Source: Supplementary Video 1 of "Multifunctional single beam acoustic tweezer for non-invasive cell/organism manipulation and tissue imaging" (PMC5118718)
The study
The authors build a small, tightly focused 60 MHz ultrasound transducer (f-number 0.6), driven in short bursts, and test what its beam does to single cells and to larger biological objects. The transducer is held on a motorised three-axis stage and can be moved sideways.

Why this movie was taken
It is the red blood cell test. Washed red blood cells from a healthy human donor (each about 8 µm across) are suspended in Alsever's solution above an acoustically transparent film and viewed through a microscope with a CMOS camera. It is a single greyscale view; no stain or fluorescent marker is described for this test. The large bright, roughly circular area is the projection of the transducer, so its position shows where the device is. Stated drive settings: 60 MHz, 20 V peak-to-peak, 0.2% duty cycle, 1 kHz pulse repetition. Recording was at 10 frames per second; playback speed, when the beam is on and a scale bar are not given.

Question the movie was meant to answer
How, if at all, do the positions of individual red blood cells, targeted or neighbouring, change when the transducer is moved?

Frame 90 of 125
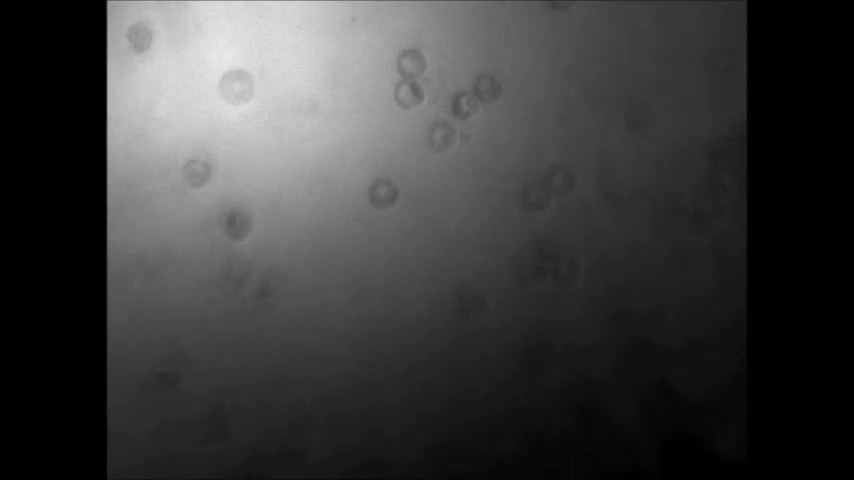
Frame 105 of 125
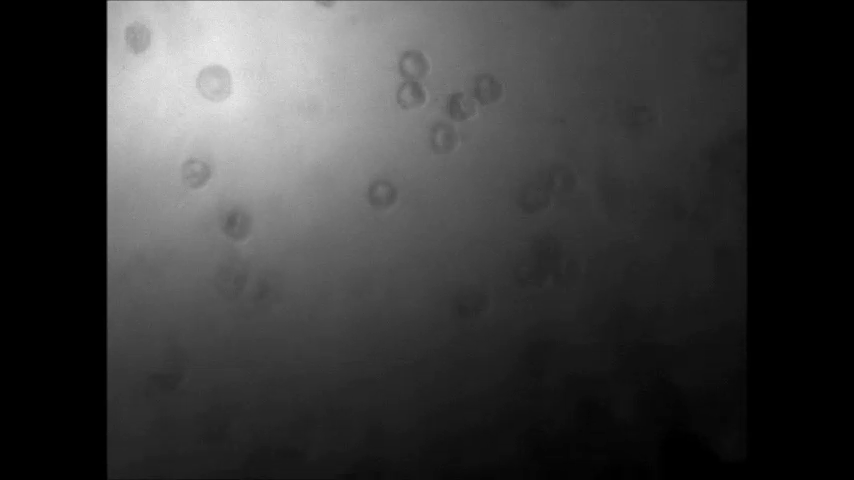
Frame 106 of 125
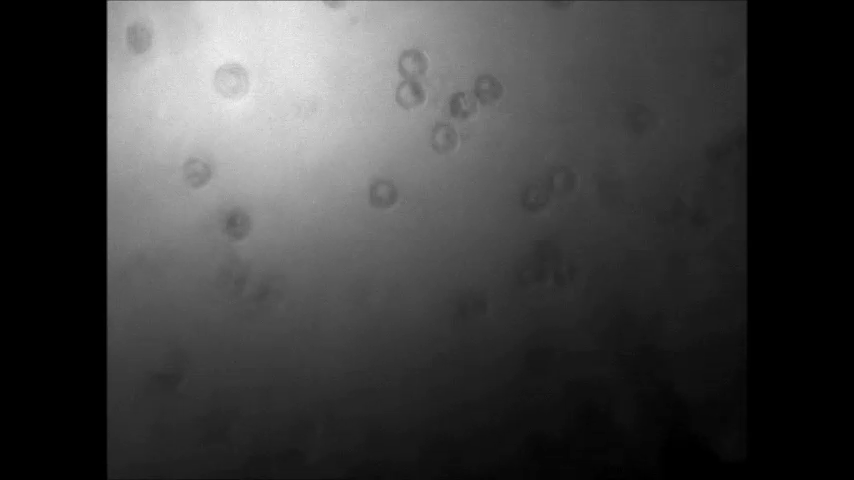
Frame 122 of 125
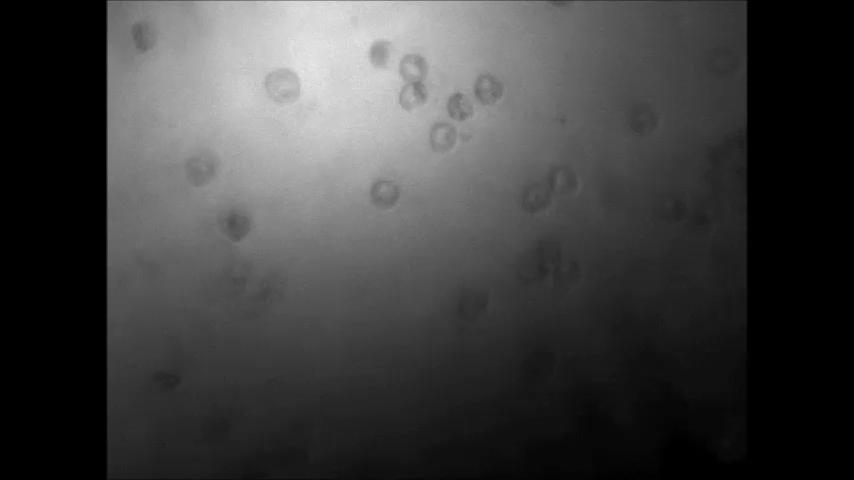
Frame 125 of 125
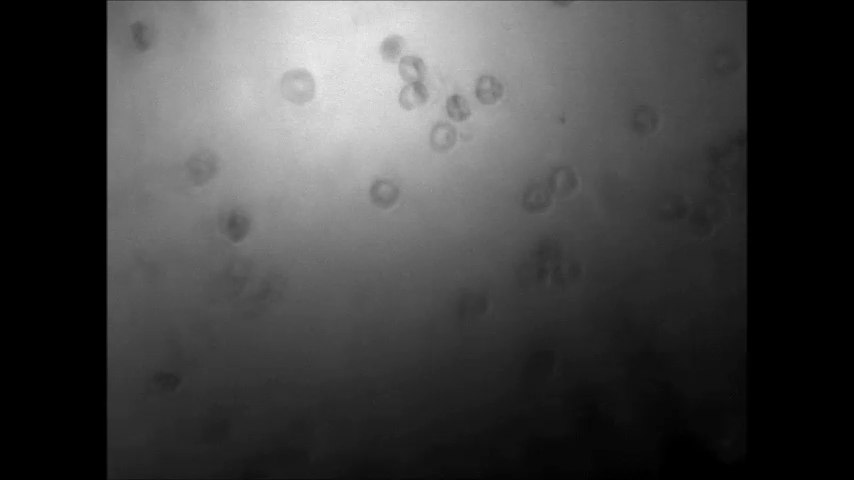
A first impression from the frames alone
A second red cell is drawn in, then holds a nearly fixed distance from the trapped disc while its bearing changes. Frames: the newcomer closes in between 107 and 111 while the disc and projection are nearly still. From about 114 to 125 it stays a little over three cell diameters (about 26 µm) from the disc as both advance. The direction from disc to newcomer rotates by several degrees while the distance hardly changes. Inference: a fixed radius with free bearing suggests a ring-shaped secondary trap, such as a side lobe, rather than a rigid link between the cells. Established: the wavelength at 60 MHz in water is about 25 µm, so a side lobe near that radius is plausible for a tight focus. Against this, settled cells at similar distances were not captured. A local streaming cell or a scattering-mediated (secondary Bjerknes-type) force could also act. The background does not mention capture of a second cell.

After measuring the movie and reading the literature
A second blood cell follows at set distance
In one event at the end of the movie, a second free red blood cell drifts in and then moves along with the cell dragged by the ultrasound beam, at an almost constant gap of about one sound wavelength, for 12 frames; what holds the gap is untested.

This is one event: one newcomer, 12 frames, no repeat. The tests that would name a cause (beam off, empty trap, flow tracers, field map) cannot be run on this file.

The movie shows one red cell carried by the tweezer among cells resting on a film. Near the end a second, dark, compact cell enters at the top edge. I tracked both in every frame.

The first reader is right in outline but wrong about the approach. In frames 107-111, with the projection still, the newcomer stays near 125 px from the trapped disc and slides sideways at about 5 px per frame, so it was already drifting. The gap closes in frames 111-115, from 123 to 94 px: one step is mostly the disc advancing, but in 112-114 the newcomer itself moves inward. From 114 to 125 the distance is 98.9 px, SD 2.2, while the disc advances 41 px. The bearing falls from 28 to 19 degrees, then rises to 22 as the newcomer touches the upright pair.

A smoothly drifting cell would give an SD of about 3 px, so constancy alone is weak. Stronger is that the newcomer steps with the disc (r = 0.87, slope 0.98, 11 steps; 0.92 before contact), while 22 settled cells or patches give slopes of at most 0.13. Against this, serial steps cannot give better than 1 in 11, one step carries much of the correlation (0.69 without it), the newcomer follows the projection poorly (r = 0.35), and it was already partly coupled before the plateau (slope 0.37). That last result speaks against a sharp ring and suits flow.

By the published scale bar the gap is 22-23 um; taking cells as 8 um, about 26 um. The stated geometry predicts a side lobe at 24.5 um, -16 dB. But one wavelength is also natural for scattering between cells, and streaming could stall a free cell ahead of the beam. Settled cells at this radius hardly moved, but may be stuck.

The paper does not report it: it says nearby cells do not affect manipulation, and Fig. 1b lacks the newcomer. Supplementary Figs 1-2 show no side lobes. The egg movie cannot test it. Secondary rings that trap extra particles are known for vortex tweezers (PMC6461452); in ten short searches I did not find it for a plain focused beam with red cells.

Verdict: the following is real and unreported, seen once. Side lobe and travelling streaming are about equally likely; I lean to the side lobe only on the radius match.

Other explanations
1. Streaming that travels with the beam, or flow from the moving transducer: about 35%, as likely as the side lobe. For: the newcomer enters already moving about 5 px/frame with the stage still; partial coupling (0.31-0.37) outside the plateau looks like graded flow; it looks dark and compact, perhaps at another height. Against: slope near 1 in the plateau, and inward motion then stopping. No moving tracers seen, so untested.
2. Secondary scattering force or acoustic binding between the cells: about 15%. For: natural length about one wavelength (24.8 um), free bearing, steps follow the disc better than the projection (0.87 against 0.35). Against: the terms quoted in PMC7074662 fall as d^-2 to d^-4, weak at three diameters. Needs the empty-trap control.
3. Coincidental drift, then contact with settled cells: about 13%. For: smooth drift gives distance SD 3.0-3.2 px; circular-shift p floor 0.09. Against: pre-contact step r = 0.92 (n = 7); the gap stayed 100-101 px in contact.
4. Tracking or splicing artefact: under 2%. The cell is visible by eye in consecutive frames; settled cells give slopes of at most 0.13.
5. Rigid link: contradicted, since distance went from 127 to 94 px and bearing by about 20 deg.

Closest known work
Nearest: PMC6461452 (opened) states that weaker secondary rings of cylindrical vortex tweezers 'can also trap particles', limiting selectivity. Same: secondary-ring capture beside a central trap. Left as new, if the side-lobe reading holds: a plain focused 60 MHz beam and a red cell; one event only.
PMC7447757 (opened): focused vortex for human cells; cells within about 40 um, the first ring radius, are attracted to the centre; secondary rings are a design concern. Passages read show no follower cell.
PMC7074662 (opened): secondary force brings red cells to fixed silica beads at 2 MHz in a standing wave; attraction to the bead, not a wavelength-scale gap.
PMC4788601 (opened): 50 MHz f/0.9 tweezer moves one 10 um bead; passages found mention no second particle.
PMC10658455 (opened): hollow particles cluster at a focus, streaming noted; not a ring follower.
PMC4435214 (opened): simulated multiple trapping; search for side lobes found nothing.

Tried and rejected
Illumination centre as beam position: rejected; slope 0.58/0.42 against the disc, partly outside the frame. Plain centroid at the border: biased by cropping, replaced by a disc fit. First disc-fit script failed on an index error and was rerun. Search for moving tracers: none seen, so flow is untested, not excluded. Settled cells by distance: mean shift 0.6 and 0.06 px at 80-120 px, 2.4 px outward at 60-80 px; possibly adhered, so a weak control. Plain shuffle p = 0.0003 treats serial steps as independent; circular shifts can only give 1 of 11. 'Barely coupled outside the plateau' (my first draft) withdrawn: slope 0.31-0.37.

